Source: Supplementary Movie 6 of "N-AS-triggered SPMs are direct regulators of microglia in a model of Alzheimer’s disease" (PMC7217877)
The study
The authors examine N-acetyl sphingosine (N-AS), the enzyme COX2 and lipid mediators called SPMs in microglia, the brain's immune cells, in models of Alzheimer's disease. They test what adding N-AS does to microglia, in mice and in cultured human cells.

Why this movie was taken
It is one of six conditions in a live phagocytosis assay on SV40-immortalized human microglia (with or without amyloid β; each untreated, with N-AS, or with N-AS plus zileuton). Here the cells received amyloid β (50 µM, 24 h), then zileuton (50 µM, 24 h), a 5-LOX inhibitor used to block SPM production, then N-AS (2.5 µM, 2 h). Green is FITC beads, pre-coated with serum, added just before imaging; grey appears to be transmitted light. Single panel, laser-scanning confocal. The paper states one image every 5 min for 2 h, but the file's frame count does not match this simply and no clock is printed, so frame times are uncertain. Scale bar 30 µm.

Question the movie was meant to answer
Under this combined treatment, do the microglia take up beads, and if so how many and when?

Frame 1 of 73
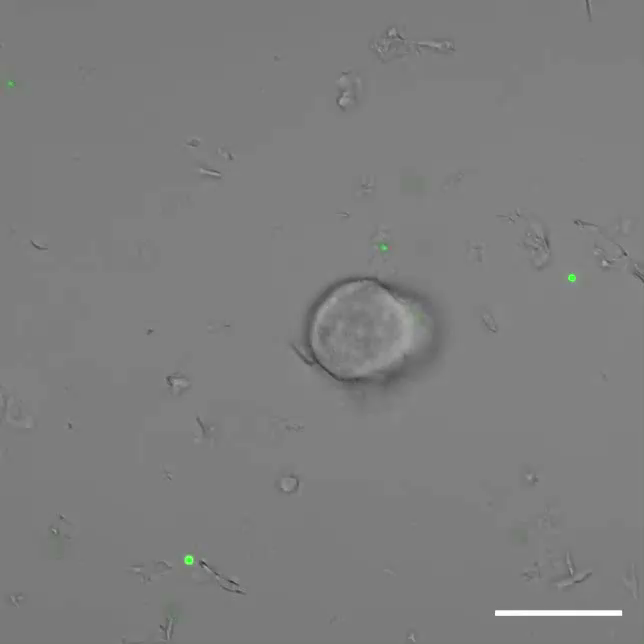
A single human microglial cell, a professional phagocyte, sits among serum-coated FITC beads that serve as its prey. In phagocytes generally, serum proteins such as antibody and complement on a bead engage surface receptors, actin pushes a membrane cup around it, and the cup closes into a phagosome that is drawn inward. Amyloid β is expected to burden this machinery. N-AS is being tested as a signal that acetylates COX2 and raises SPMs, lipid mediators that favour clearance; zileuton should blunt that arm by inhibiting 5-LOX. The assay therefore asks whether N-AS can still support uptake when SPM synthesis is blocked.

At the start the cell is rounded, about 25 µm across, with a granular interior and no spread lamella or long processes; an out-of-focus bulge on one side suggests that part of it stands above the focal plane. Rounding could reflect amyloid stress, drug toxicity or weak adhesion, and one frame cannot separate these. The free beads, roughly 2 µm wide when in focus, all lie off the cell, the nearest a dimmer one about 7 µm beyond its margin. A very faint FITC signal over the bulge may be a bead above or against the cell, so no uptake is established. The scattered fragments and rods are probably amyloid aggregates, since they crowd the study's amyloid-treated recordings and are sparse in the amyloid-free ones, though cell remnants may be mixed in.

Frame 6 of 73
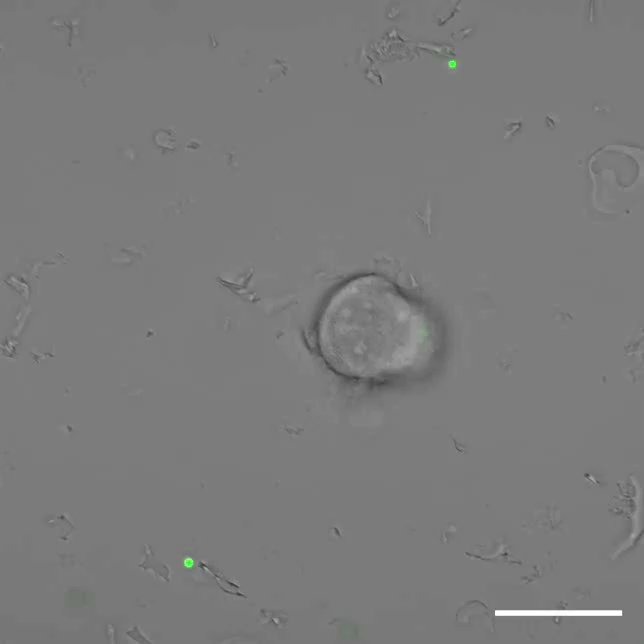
The microglial cell is holding one FITC source against or inside its bulging side, while the other beads show no capture. That weak signal keeps its place on the cell throughout the interval and briefly sharpens to a small spot before dimming again. Most free beads and fragments are replaced between images, so they are probably drifting in the medium, and the bead first seen several micrometres beyond the margin leaves without visible contact. Persistence on the cell therefore favours a tethered or already engulfed bead over one floating past, but its changing sharpness probably reflects depth, and neither a phagocytic cup nor inward transport is visible.

The cell stays round and sends out no lamella, so it seems to depend on chance contact with beads rather than reaching for them. A rod at its margin now lies closer against it, perhaps stuck to the membrane. Pale round spots inside are clearer, possibly vesicles, though a focus shift could also reveal them.

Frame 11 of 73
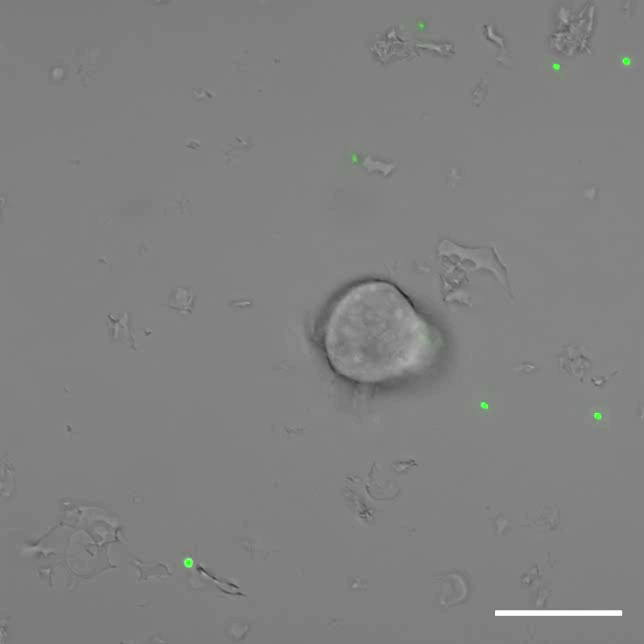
The microglial cell meets a bead at its bulging side but does not visibly take it in. A sharply focused FITC bead appears at the outer edge of the bulge partway through the interval and is gone soon after, with no cup around it and no bright bead inside the cell afterwards. It most likely drifted off before receptors could hold it, though uptake followed by a move out of focus cannot be excluded. A faint haze along the neighbouring edge appears only briefly, so it is probably a passing bead.

The weak FITC source in the bulge persists without brightening or moving inward, still fitting one tethered or engulfed bead. Around it, the cell has tapered from a rounded bulge into a blunter cone with a straighter flank, perhaps through cortical actomyosin tension, though tilt or depth could contribute. One distant bead stays beside the same rod throughout, presumably stuck to the dish, so not all the prey is drifting.

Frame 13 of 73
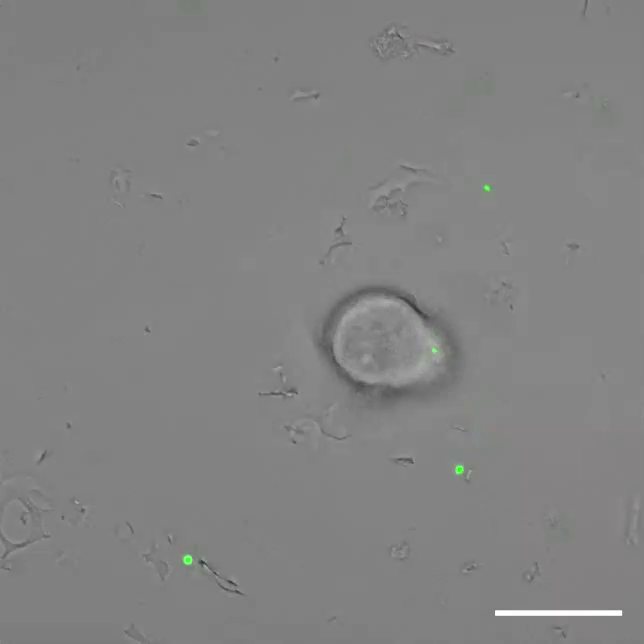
The microglial cell most likely still holds the same FITC bead in its bulge, and that bead has come partly into focus. The weak haze is now a small, brighter spot near the tip, shifted only about as much as the cell body itself, which fits a bead carried with the cell better than one drifting past. Nearly all the free beads and fragments have changed places. The bead may be lying in a phagosome or bound to the membrane; without a visible cup or a move toward the cell centre, internalization remains unproven. A faint haze lingers around the spot, so a second bead landing there is also possible.

The cell body is slightly smaller and more oval, with a softer outline and a broader dark rim. The dish-bound bead and rod stay sharp, so a focus shift alone is unlikely; the cell has probably contracted or tipped on a weak attachment, which could also have brought the bead into focus.

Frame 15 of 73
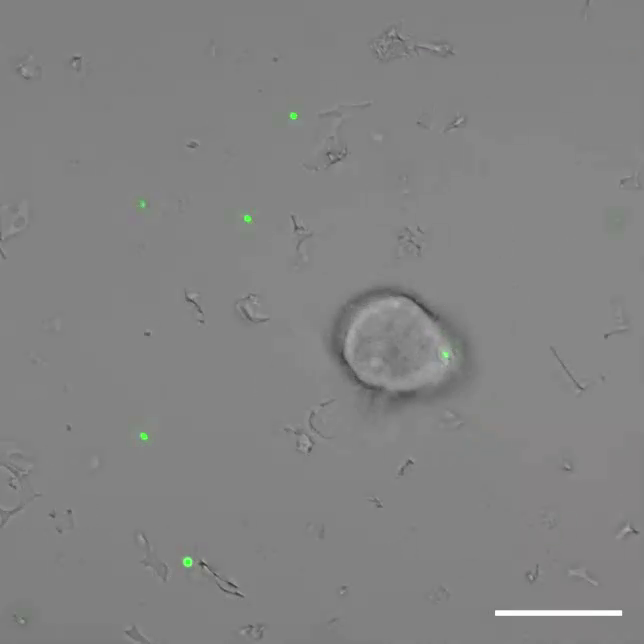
The microglial cell keeps firm hold of its bead as it shifts a couple of micrometres over the dish, so the bead travels with the cell. The bead and the pale vesicle-like spot deep in the cell move by nearly the same amount, while the bead stuck to the dish barely moves and the other free beads change places. This strengthens the case against a passing bead, although a receptor-tethered bead would ride along just as an engulfed one would.

The bead is brighter and sits in a small pale patch, and the cell's sharp outline now reaches out around it near the tip. Cytoplasm may be closing around the bead, or the bulge may have settled into the focal plane; without a resolved cup or inward transport, uptake remains probable rather than shown. The body has filled out and become more angular, which argues against continuing contraction. With no leading lamella, the shift looks more like rolling or slipping on weak adhesions than crawling.

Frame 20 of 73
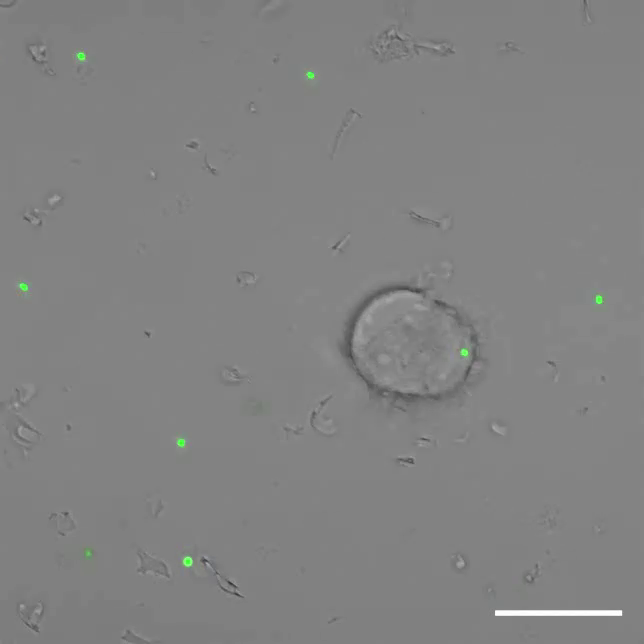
The microglial cell now surrounds its bead in outline, because the flank bearing the bead has spread outward and rounded out rather than because the bead has been carried inward. The bead went from the tapered tip to about 2 µm inside the margin, yet it moved farther from the vesicle-like spot deep in the cell. The bulge has probably settled toward the dish: the dark rim has thinned and the bead is now as crisp as free beads, while the dish-bound bead kept its focus.

This makes engulfment more likely, since the bead stayed with the cell through the reshaping, but a bead above or beneath the cell would look the same. The bead-side margin is now uneven, with small projections that may be actin ruffles or stuck debris, so the cell may be gaining adhesion and surface activity. Another bead drifted by no closer than about 13 µm and was not captured, so the count remains one probable uptake.

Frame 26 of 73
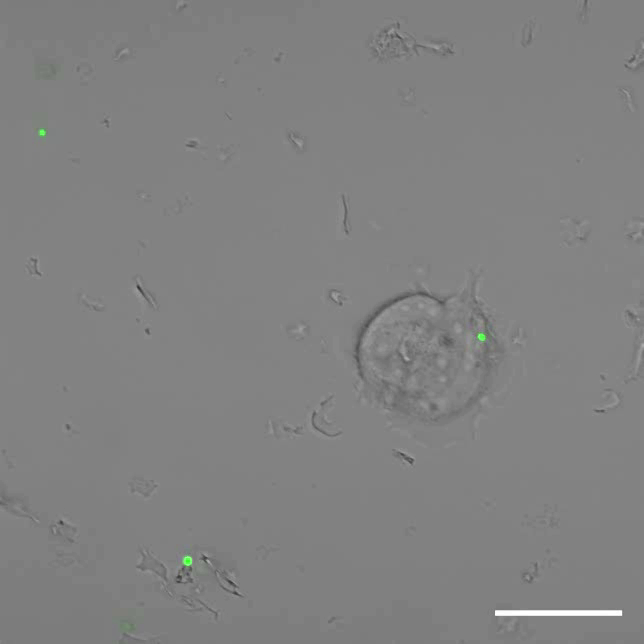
The microglial cell has begun to attach and spread, pushing out thin spikes and a faint, flat skirt from its bead-bearing and lower sides, while the opposite side keeps its steep dark rim. A process several micrometres long rises beside a new notch and persists, so actin polymerization and new adhesions are probably flattening the rounded body on one side. This active reshaping argues against a dying cell and updates the earlier picture of one that sent out no lamella.

The bead rides with the spreading flank and shifts a few micrometres along the cell's edge, but not toward the centre. Cytoplasm now extends beyond it, strengthening probable uptake, though it could still lie on the surface. A second bead touched the opposite lower margin and then left; repeated images make that contact's duration uncertain. More pale, vesicle-like spots and dark granules are visible inside, perhaps endosomes or vacuoles, or contents revealed by flattening. The count remains one probable uptake.

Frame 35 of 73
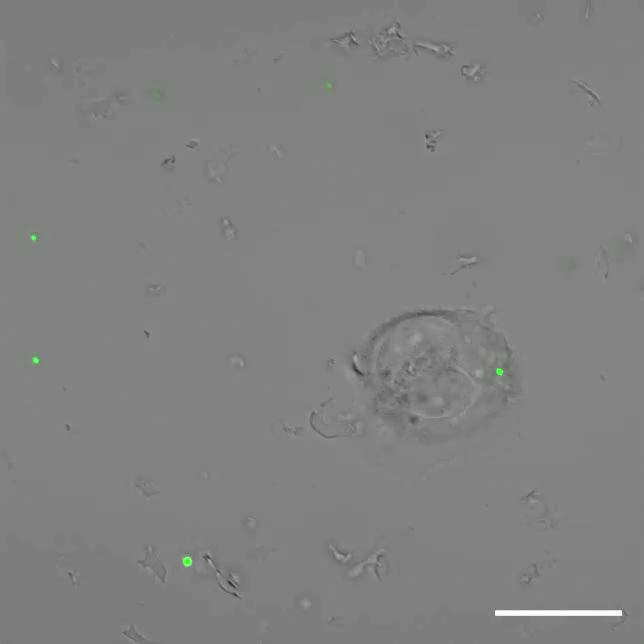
The microglial cell is flattening further onto the dish, and its thinner body now shows its internal layout. Cytoplasm has filled the notch beside the tall process, which has shortened to a stub, leaving a broad, granular margin on the bead side. This fits adhesion and actin-driven spreading replacing isolated spikes. The opposite side has also drawn out into a point, so attachment is no longer one-sided.

Two large, smooth-edged round bodies meet at a cleft in the cell centre. They are probably two nuclei or one deeply lobed nucleus, although large vacuoles remain possible. Some of the pale spots I called vesicles may therefore be nucleoli.

The bead moves several micrometres, partly with the whole cell and partly along its edge. It now lies in the cytoplasmic zone between these bodies and the margin. Internalization looks likelier, but there is no clear transport toward the nucleus, and surface attachment is not excluded. Other beads pass nearby uncaptured, so the count stays at one probable uptake.

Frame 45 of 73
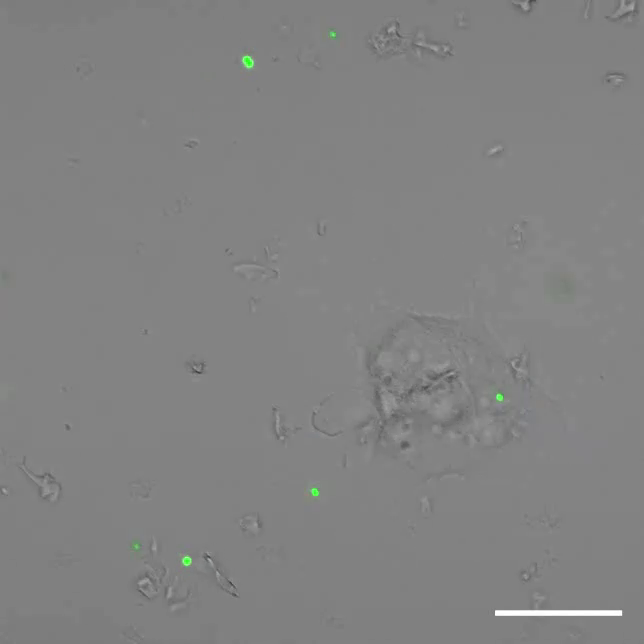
The microglial cell completes much of its shift from a rounded body to a thin, spread one. Its steep dark rim fades, and a broad skirt with fine spikes and threads extends on several sides. The flank that had drawn to a point is now nearly straight, probably held under actomyosin tension between new adhesions.

The bead travels about 6 µm, and a dark granule across the cell moves by a similar amount in nearly the same direction, so it is probably carried with the cell contents. Cytoplasm now extends well beyond it, making a phagosome likelier, though with no clear approach to the nuclei.

A second bead reaches the margin near the first but is soon gone, so the count stays at one probable uptake. A fragment, possibly amyloid, stays at that margin and may be bound.

The two round bodies persist with dark granules crowded in the cleft between them, favouring paired or lobed nuclei, with organelles perhaps gathered there.

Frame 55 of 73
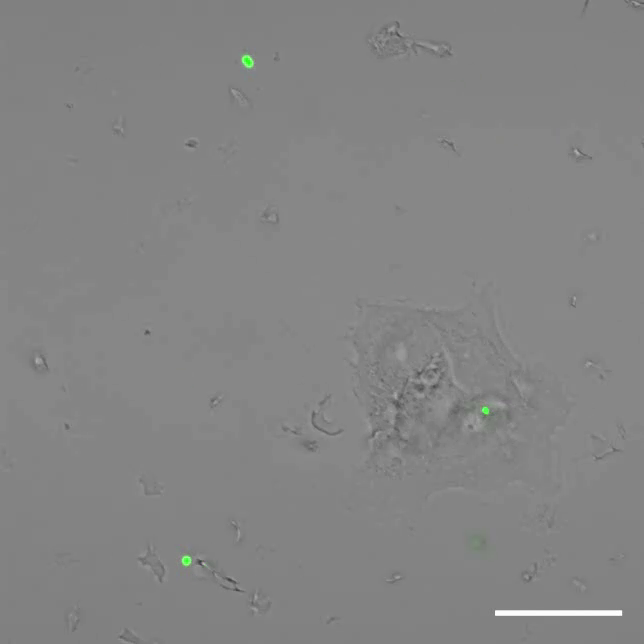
The microglial cell now appears to be drawing its bead inward, the first such movement in this movie. The bead ends roughly 3 µm closer to the lower nucleus-like body while that body stays nearly in place and the margin advances outward, so it is no longer just riding with the cell. This fits a phagosome being hauled along microtubules by dynein, as in other phagocytes, though retrograde actin flow could carry a surface bead the same way. A pale vesicle-like spot and a fold now lie beside it, possibly vacuoles or a membrane ruffle.

Spreading reaches the formerly steep side, which becomes a thin, ragged lamella. Elsewhere the edge bows inward between points, probably actin cables pulling between adhesions. The central granules loosen into a cluster with ring-like vesicles, perhaps endolysosomes.

The bound fragment fades as cytoplasm extends past it, so it may be overrun or engulfed. Another bead briefly reaches this margin and leaves; probable uptake remains one.

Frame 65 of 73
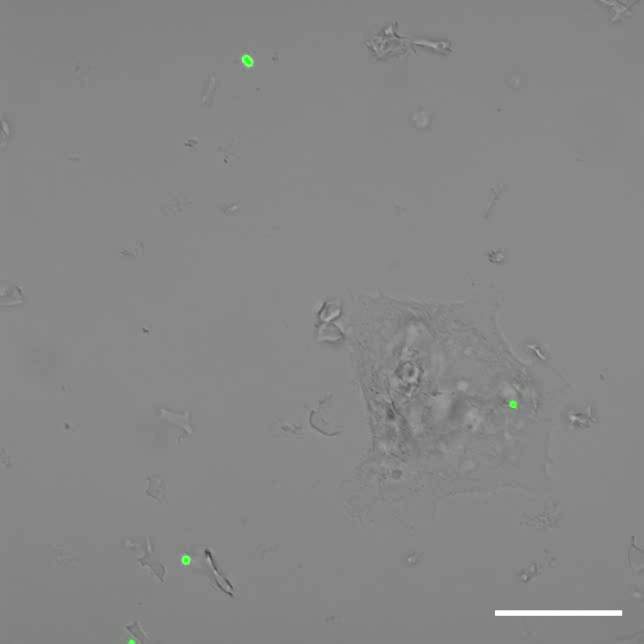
The microglial cell has moved its bead back outward, so the inward haul I described was not sustained. The bead first stays at its deepest point, then travels about 7 µm toward the nearby margin in steps over the second half of the interval, while the pale vacuole-like body it had been touching stays put. Another pale body on the bead's outer side shifts outward by about 3 µm over those steps, so local cytoplasmic flow may carry part of it, but the bead outruns that body and is therefore moving through or over the cell rather than just riding with it. A thin dark line lies ahead of the bead and the bead advances along it, perhaps a membrane fold or a cytoskeletal track. Latex-bead phagosomes from other cells move both ways on microtubules through kinesin and dynein (PMC5954897), which would fit. A surface bead would more often be swept inward by actin flow, but slipping along the membrane is not excluded.

The lamella on the bead's side draws back by a few micrometres, while the opposite flank bows inward and a ragged skirt remains below it, so spreading has given way to edge remodelling. The internal fold fades, probably as the cell flattens further.

A second bead appears over the lower cytoplasm and another at the margin; neither remains. A faint FITC streak beside the held bead is unresolved. Probable uptake stays at one.

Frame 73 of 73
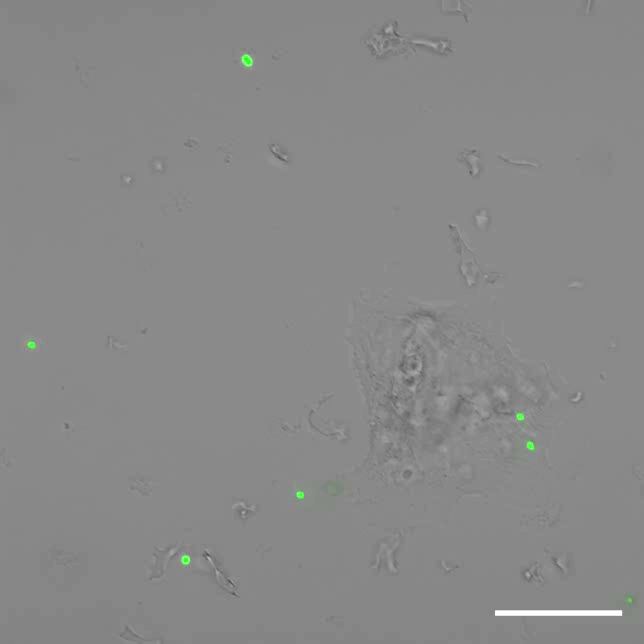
The microglial cell ends the movie still holding its original bead, which moves little at first and then shifts about 3 µm outward. A thin dark line now trails from the bead back toward the cleft between the nucleus-like bodies, where during the earlier run a line lay ahead of it. This fits a bead moving along a membrane fold or a cytoskeletal track, but the line is broken and unlabelled, so its nature is open. The bead moves away from the nuclei, so the phagosome, if it is one, never settles near them. The unresolved FITC streak beside it is gone, so that was probably a passing bead.

The cell stays thin and adherent; its ragged lower skirt becomes harder to see, while fine spikes mark the upper bead-side edge, consistent with continued actin remodelling.

A second sharp bead lies over the cytoplasm about 7 µm from the first, but only in the final image, so capture cannot be told from transit.

The answer is one probable uptake, associated from the start and never proven internal. It suggests uptake is possible despite zileuton, but one cell cannot show that N-AS restored it.

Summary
A phagocyte tethers serum-coated prey through receptors, encloses it with actin-driven membrane, then moves the phagosome along the cytoskeleton. The movie shows parts of this in one human microglial cell. Times are given as frames. The 73 frames hold only 44 different images, the rest being repeats; at the stated 5 min per image they would span about 3.6 h, whereas a 2 h recording would need about 2.8 min per image.

In frames 1–15 the cell is round, about 25–30 µm across, and weakly attached, with a faint FITC source on its bulge that resolves into a bead carried with the cell. By frame 20 the bead lies within the cell outline. From frame 26 the cell extends spikes and a skirt, and by frame 45 it is thin and broadly spread, with cytoplasm well beyond the bead. The bead moves about 3 µm inward by frame 55, then about 7 µm back outward by frame 65, and ends near the margin. The cell finishes about 50 µm wide, with remodelling edges. Several other beads touch it and leave.

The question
Partly answered. The cell probably takes up one bead. A FITC source is associated from frame 1, is a distinct spot by frame 13, lies inside the outline by frame 20 and moves with the cytoplasm by frame 45. Its travel relative to the cell contents in frames 55–65 fits a phagosome. No cup or closure is seen, and a projected view cannot exclude a surface bead, so the moment of uptake is unknown. A second bead over the cell appears only in frame 73 and cannot be counted. In the companion recordings, the cell given amyloid and N-AS without zileuton also keeps one edge bead while it spreads, and the cell given amyloid alone keeps none in the images sampled. That fits uptake despite zileuton, but with one cell per condition it cannot show what N-AS, amyloid or 5-LOX inhibition contributes.

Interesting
First, the round cell spreads to reveal two large round bodies in a shared cytoplasm (frames 35–45). It may have left mitosis without dividing, or simply have reattached after stress. SV40-immortalized epithelial cultures do contain polyploid giant cells (PMC4918945), and in the companion recording with N-AS and zileuton but no amyloid a cell rounds up, divides and respreads, so mitotic rounding occurs in this line. Here no chromosome plate or furrow is seen. Spreading is certain; two nuclei are moderately likely, failed division speculative. Filming H2B and tubulin reporters from before rounding would distinguish these.

Second, the bead moves inward and then outward instead of settling near the nuclei. Size alone could explain part of this: in macrophages, 3 µm phagosomes run persistently to the nucleus, 2 µm ones often pause and 1 µm ones often move outward (PMC5719076), and this bead is about 2 µm. Its net outward speed, roughly 0.4–0.7 µm/min, is below their 1.9–2.5 µm/min, so it may move in bouts between images or be carried partly by cytoplasmic flow. Impaired maturation after amyloid is possible, but two beads held by the amyloid-free, N-AS-treated companion cell also stay peripheral. The reversal is clear, its cause unknown. Bead tracking with LAMP1 and pH reporters, an outside-only bead stain and nocodazole would test it.

Third, beads repeatedly reach the margin but leave, even after spreading, so firm tethering may limit uptake more than encounter does. Confidence is low with so few contacts, each seen in a single image. Comparing IgG-, complement- and uncoated beads, with receptor blockade and contact-time measurements across conditions, would test it.

